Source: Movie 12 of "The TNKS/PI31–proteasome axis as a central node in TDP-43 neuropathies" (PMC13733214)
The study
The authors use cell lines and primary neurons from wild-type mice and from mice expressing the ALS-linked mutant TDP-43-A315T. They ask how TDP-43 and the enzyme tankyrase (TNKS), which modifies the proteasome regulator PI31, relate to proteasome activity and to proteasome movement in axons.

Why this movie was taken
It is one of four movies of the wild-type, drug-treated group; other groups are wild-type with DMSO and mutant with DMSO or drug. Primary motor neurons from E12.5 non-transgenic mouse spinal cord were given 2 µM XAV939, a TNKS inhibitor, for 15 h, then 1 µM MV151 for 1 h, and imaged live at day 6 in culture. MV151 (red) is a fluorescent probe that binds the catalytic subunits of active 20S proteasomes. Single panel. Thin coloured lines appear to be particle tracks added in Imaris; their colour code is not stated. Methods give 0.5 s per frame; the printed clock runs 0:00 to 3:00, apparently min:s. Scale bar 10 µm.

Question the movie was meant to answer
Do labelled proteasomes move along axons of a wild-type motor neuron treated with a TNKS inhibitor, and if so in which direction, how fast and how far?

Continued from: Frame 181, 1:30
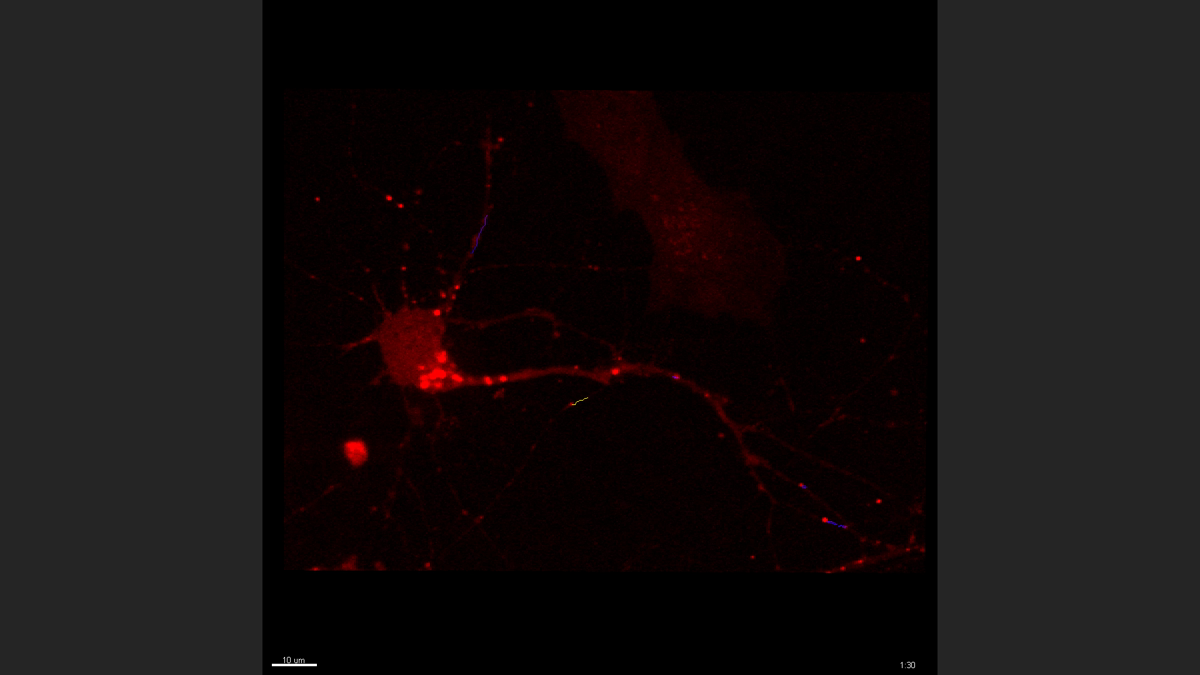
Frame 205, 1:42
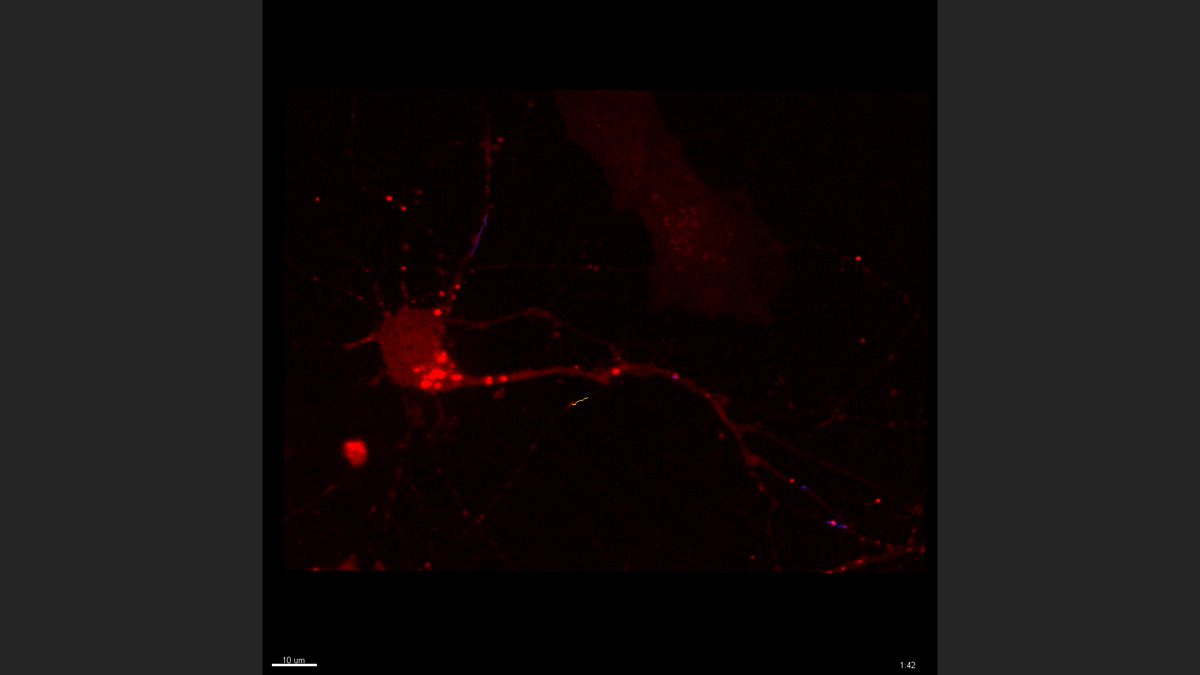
Two distal proteasome-bearing particles, in neighbouring branches of the thick process, now move in opposite directions. The inner one travels about 2.2 µm toward the soma, covering roughly 1 µm in the first 2 s and then creeping. The bright outer one holds still until about 1:38, then moves about 2 µm away from the soma by 1:42, at roughly 0.5 µm/s, while the faint punctum just beyond it in the same branch stays fixed. That fixed reference argues against pulling or drift of the fibre. Separate motor engagements fit better: if these fibres are axonal, probably dynein for the inner particle and a kinesin for the outer. The outer burst is the fastest outward movement so far, but it is still short and follows a long pause.

In the outlying fine neurite, the trailing particle pauses while its neighbour creeps on by about 0.9 µm, so the gap between them reopens. The basal cluster and particles along the thick process stay put, consistent with transport that is bidirectional but intermittent under XAV939.

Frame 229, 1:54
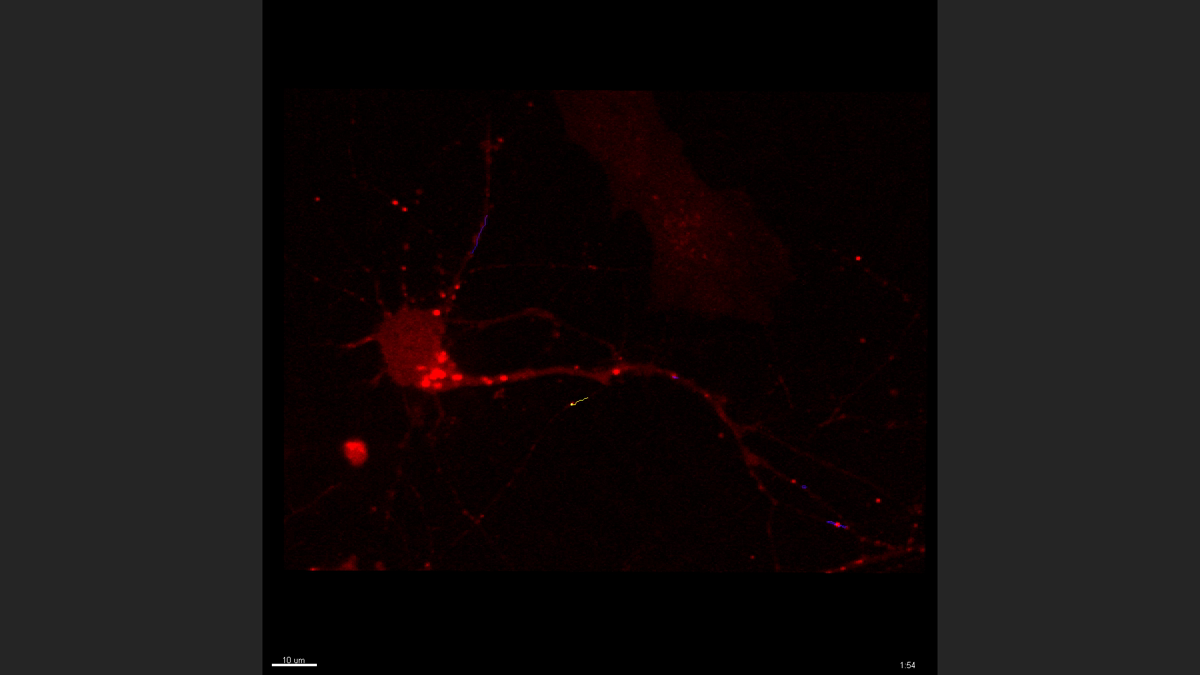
One proteasome-bearing particle in the outlying fine neurite resumes its approach to its neighbour, moving about 1.6 µm in two short steps, one between 1:44 and 1:48 and a larger one around 1:50 to 1:52. The neighbour, which had been creeping ahead, now shifts only about 0.3 µm, so the gap closes from about 3.7 to 2.4 µm and most of the movement is the particle's own. The two cargoes travel the same neurite in the same direction but pause at different times, as expected if each has its own motors that slip and re-engage.

The outer distal particle carries its outward burst on by nearly another 1 µm, mostly by 1:45, then stops. Its counterpart in the neighbouring branch barely moves, so both of those runs have ended.

A punctum in a fine neurite below the thick process is newly marked for tracking at 1:54, but has held still throughout; its drawn track, about 4 µm long, is not yet movement. The thick process and basal cluster remain static.

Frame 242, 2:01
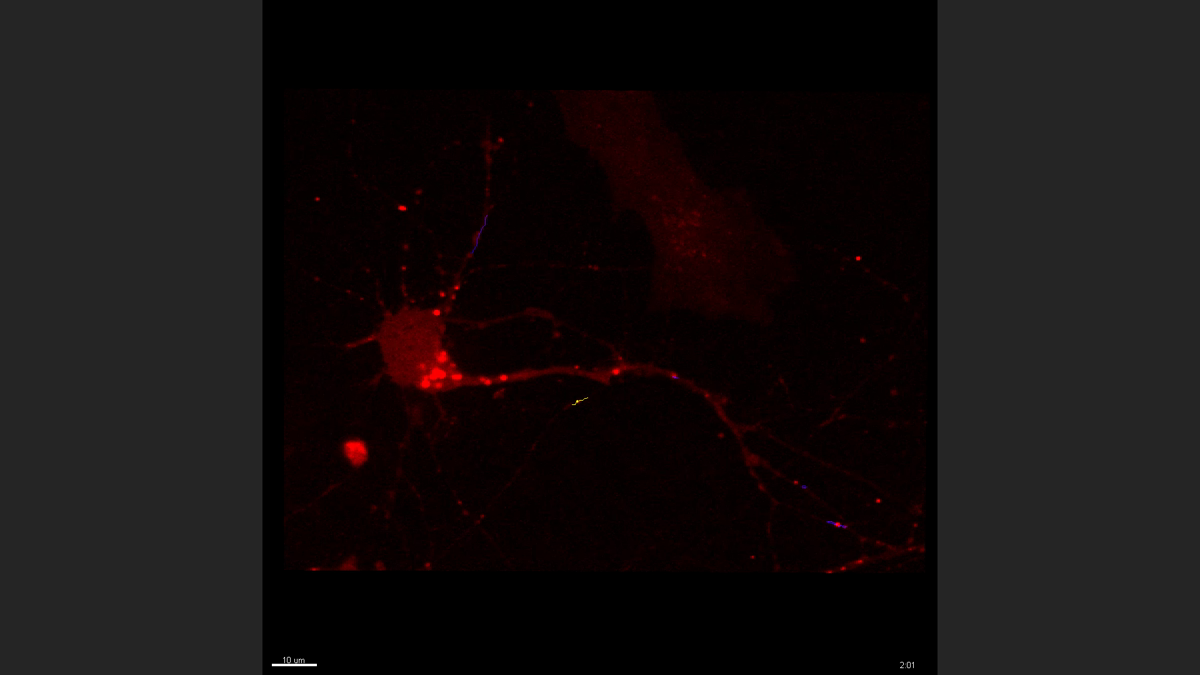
The proteasome-bearing particle in the outlying fine neurite finally reaches its neighbour. Their gap shrinks steadily from about 2.5 µm to 1.3 µm by 1:59, and by 2:01 the two form a single, slightly elongated spot. The neighbour stays almost fixed until 1:59, so nearly all the closing is the moving particle's own, at roughly 0.2 to 0.3 µm/s without the earlier pauses. That favours slow motor transport over neurite slackening. The merged spot shows overlap below the resolution limit, not fusion; the cargoes may only be passing or held at the same site.

The newly tracked particle in the fine neurite below the thick process starts to move after holding still until about 1:56. It advances about 1.3 µm toward the thick process by 2:01, along the drawn track, as if a motor had just engaged. This neurite's origin is unclear, so its direction cannot be called anterograde or retrograde.

The distal particles, thick process and basal cluster remain essentially static.

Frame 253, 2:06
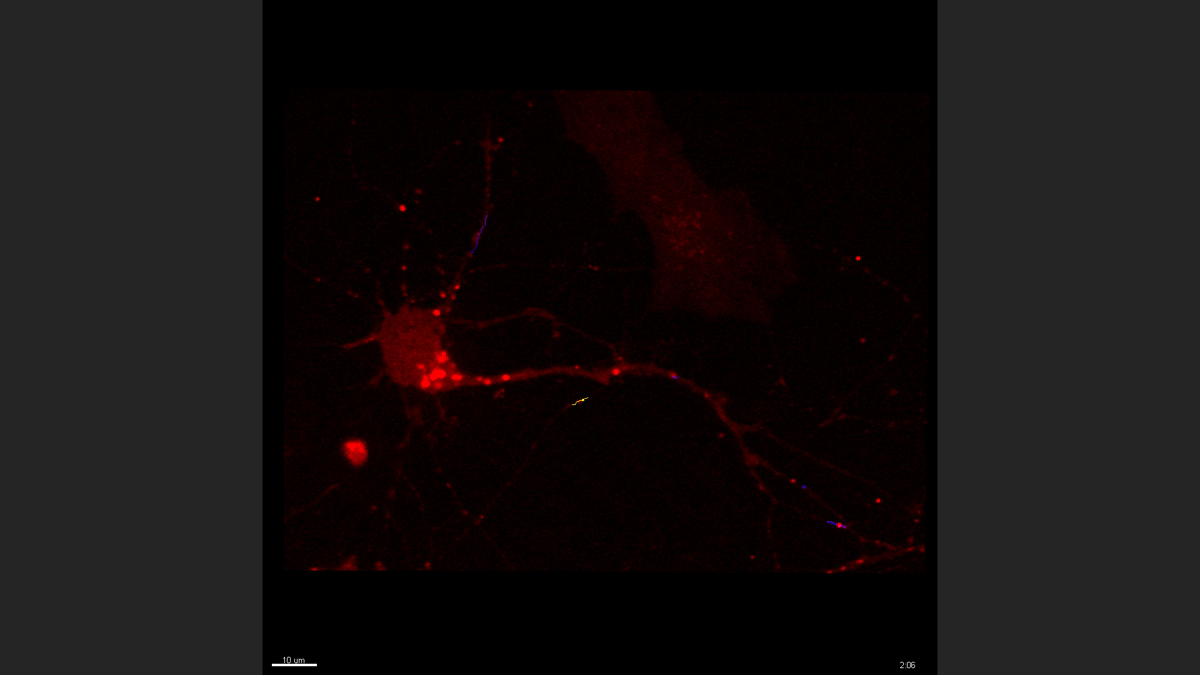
The newly tracked proteasome-bearing particle in the fine neurite below the thick process keeps moving the same way, adding about 1.3 µm along its track in 5 s. Its slow but persistent advance, near 0.25 µm/s with no reversal seen, brings the total to roughly 2.5 µm since it left its pause. This supports the idea that a motor engaged on the microtubules, although the short distance does not exclude confined movement, and the neurite's unknown origin still hides the direction relative to its soma.

In the outlying fine neurite, the two cargoes that met now form a rounder, more compact spot that stays in place. They have not passed each other, so the moving particle has probably halted where its neighbour was already held, perhaps at a shared docking site; fusion remains unproven.

The distal particles and the outer one near the base of the thick process shift by about half a micrometre or less, so the thick process, which may be an axon or a large dendrite, still shows no sustained transport.

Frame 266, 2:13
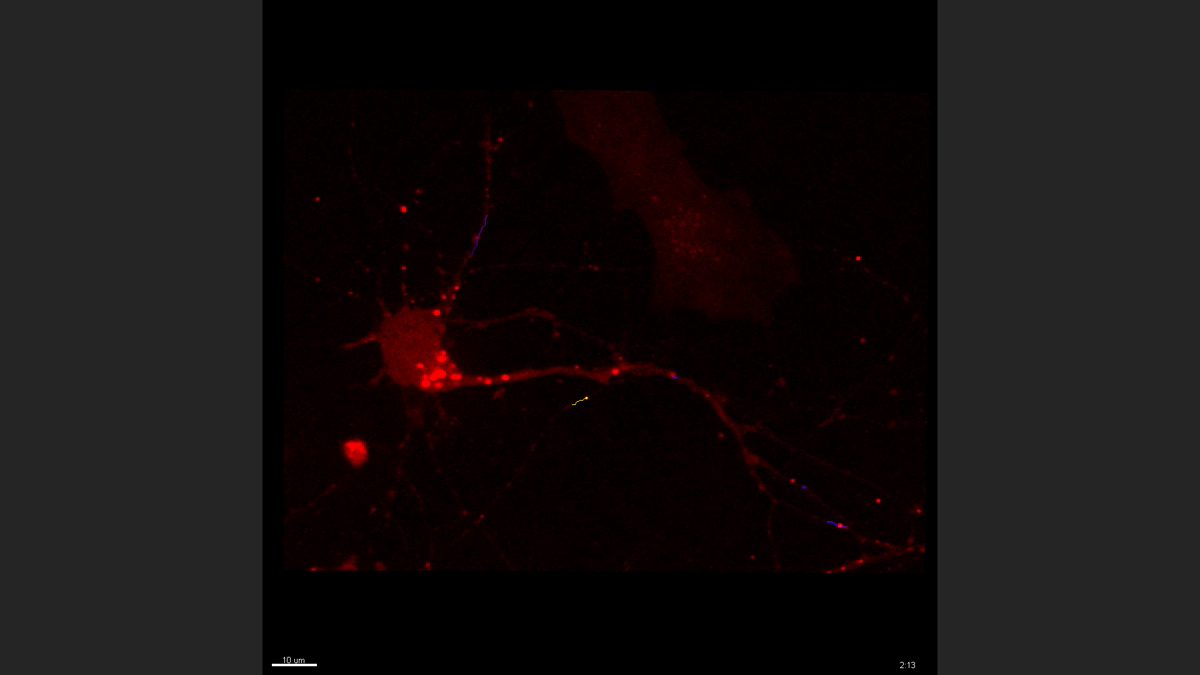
One proteasome-bearing particle in the fine neurite below the thick process pauses, then resumes travel in the same direction. It holds its place within resolution from 2:06 to about 2:11, then advances roughly 1 µm toward the thick process by 2:13. Its total displacement is now about 3.5 µm, and it sits at the far end of its drawn track. A stop of about 5 s followed by another step the same way fits a motor that detached or stalled and then re-engaged on the microtubule. The unchanged heading after the pause modestly favours this over free diffusion, though the distance is still short.

In the outlying fine neurite, the spot formed when two cargoes met stays compact and almost still, which keeps a shared holding site plausible. The distal tracked particles, the puncta along the thick process and the basal cluster also hold position, so the thick process adds no directed transport here.

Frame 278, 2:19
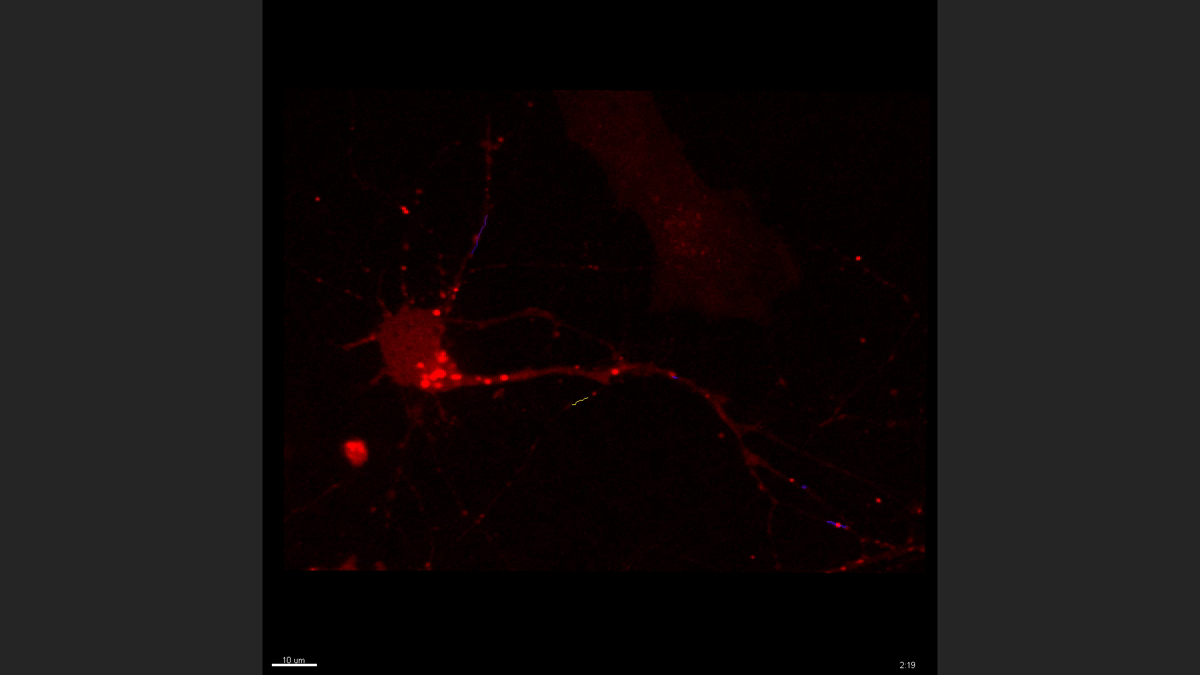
Two proteasome-bearing cargoes that had overlapped in the outlying fine neurite now separate again, so they had probably only been crowded together, not fused. Their spot stays compact until about 2:16, then by 2:19 splits into two lobes roughly 1 µm apart. One lobe keeps the old position, as if one cargo stayed tethered while the other was pulled off by a motor or slipped loose. This weakens the idea of a stable shared docking site.

The particle in the fine neurite below the thick process probably continues past its drawn track. It gains about 0.5 µm by 2:16 and about another 1.5 µm by 2:19, bringing the total to around 5.5 µm in the same direction. It dims on the way, perhaps leaving focus, so its identity is a little less certain, but the constant heading strengthens the case for motor transport.

The outer distal particle shifts only about 0.5 µm toward the soma, while the thick process and basal cluster remain static.

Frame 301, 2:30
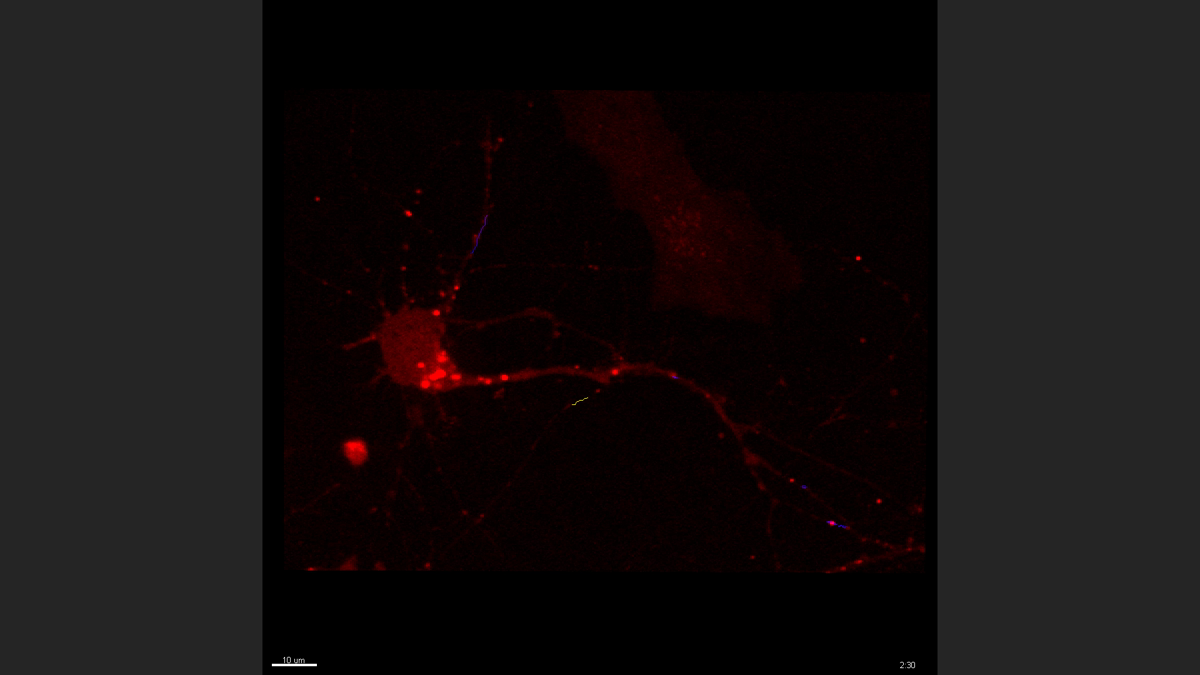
Two proteasome-bearing cargoes in the outlying fine neurite come back together, but farther along than where they had been held. They remain two lobes at 2:21, then form one compact spot about 1.2 µm nearer the soma from about 2:24 onward. One cargo had stepped ahead and the other has followed it, which suggests that the two are linked or that both re-engaged motors heading the same way. Loss of one cargo from focus could look similar.

In a second fine neurite that reaches the soma from the same side, a dimmer punctum moves about 1.4 µm toward the soma, while another punctum nearer the soma on that neurite stays put. It is another slow run toward the soma.

The particle in the fine neurite below the thick process gains about 1 µm by 2:24, then stops short of that process, its total near 6.5 µm in one direction. The outer distal particle creeps about 1.3 µm toward the soma, retracing part of its earlier outward burst; opposing motors or a loose tether could do this. The thick process and basal cluster remain static.

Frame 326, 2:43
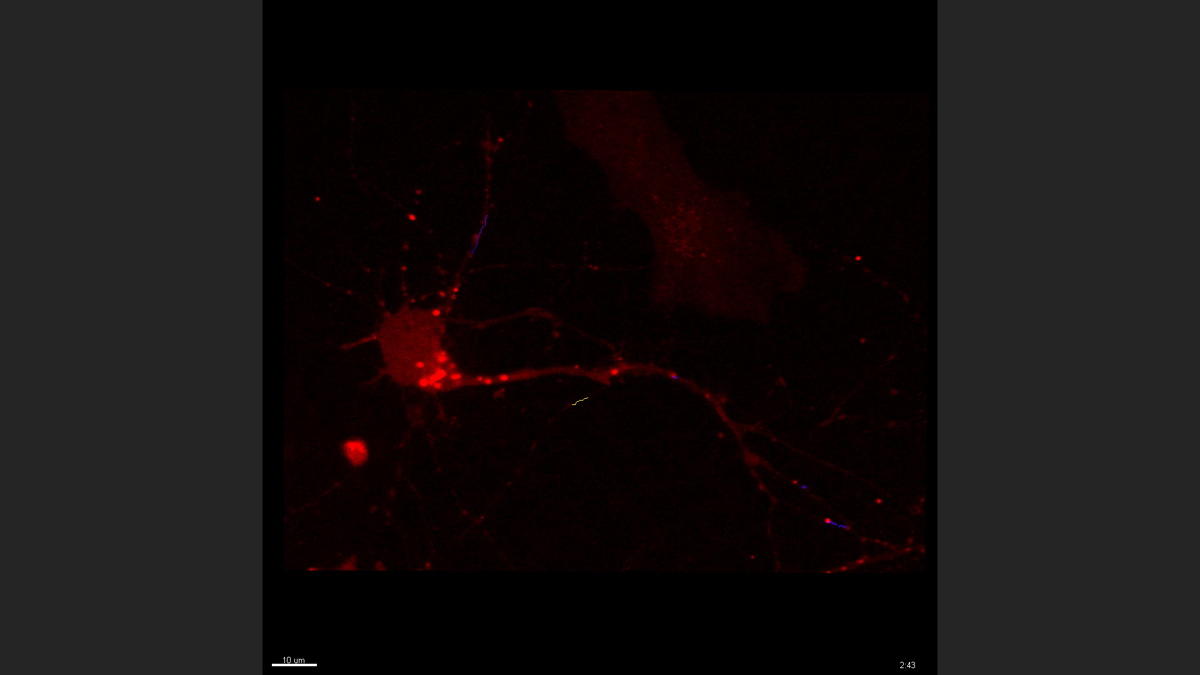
The two overlapping proteasome-bearing cargoes in the outlying fine neurite shift together by about 1.2 µm toward the soma between 2:32 and 2:36, then stop. Another punctum farther along stays fixed, so the neurite itself did not slide. A compact spot moving as one suggests the cargoes are linked, or that only one remains in focus. A second forward step in the same direction fits intermittent motor transport better than a holding site with a loose tether.

The particle below the thick process is still paused at 2:32, then resumes, moving about 1 µm more by 2:38 and fading as it comes within about a micrometre of the thick process. It is gone by 2:42. It may have joined the thick process or left focus; entry was not seen, so its measured run ends near 7.5 to 8 µm.

In the distal region, the inner particle moves under 1 µm outward by 2:36, while the outer one, in the neighbouring branch, creeps just over 1 µm toward the soma. The punctum in the second fine neurite gains about 0.7 µm toward the soma. The thick process and basal cluster remain static.

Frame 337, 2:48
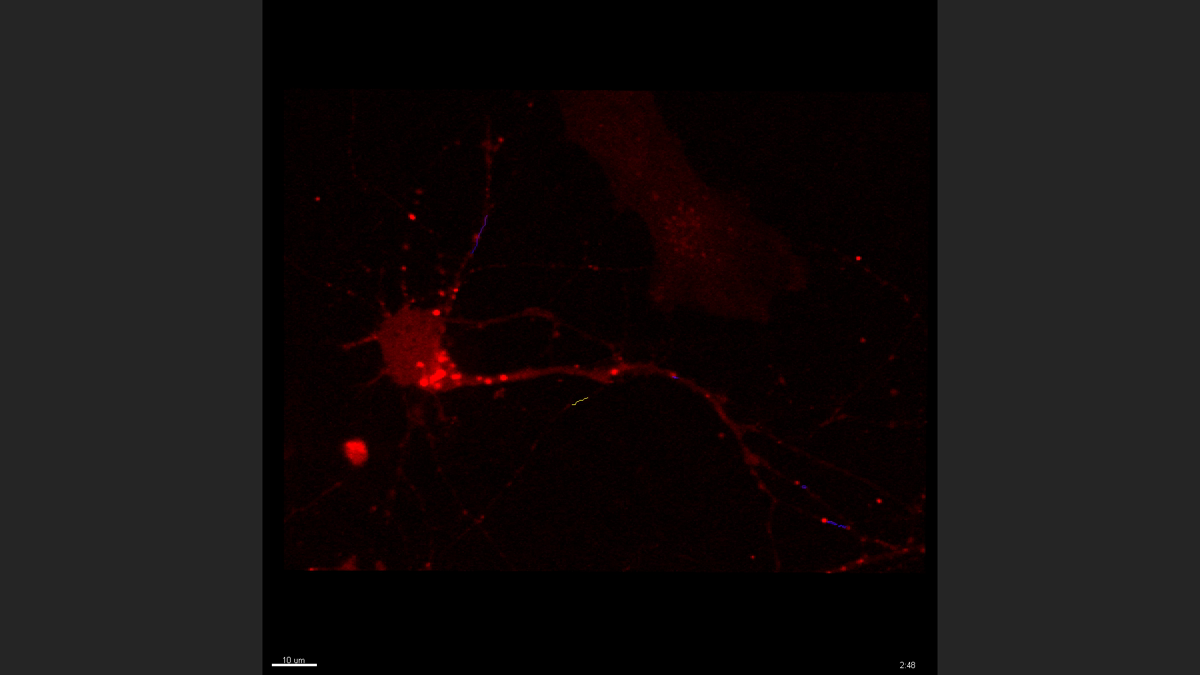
The outer distal proteasome-bearing particle takes another small step toward the soma, about 0.7 µm, mostly after 2:45. Added together since about 2:16, its inward steps come to roughly 3.4 µm, about the size of its earlier outward burst, so they read as a slow, halting return. The fainter punctum just beyond it in the same branch keeps its place, which argues against the branch itself sliding. Dynein repeatedly engaging and letting go would explain it if this branch is axonal, though recoil on a loose tether remains possible. At about 0.1 µm/s on average, it is far slower than its own outward burst near 0.5 µm/s.

The inner particle, in the neighbouring branch, shifts by less than half a micrometre. The joined cargoes in the outlying fine neurite hold position, and the lost particle below the thick process does not reappear. Puncta along the thick process and the basal cluster remain paused.

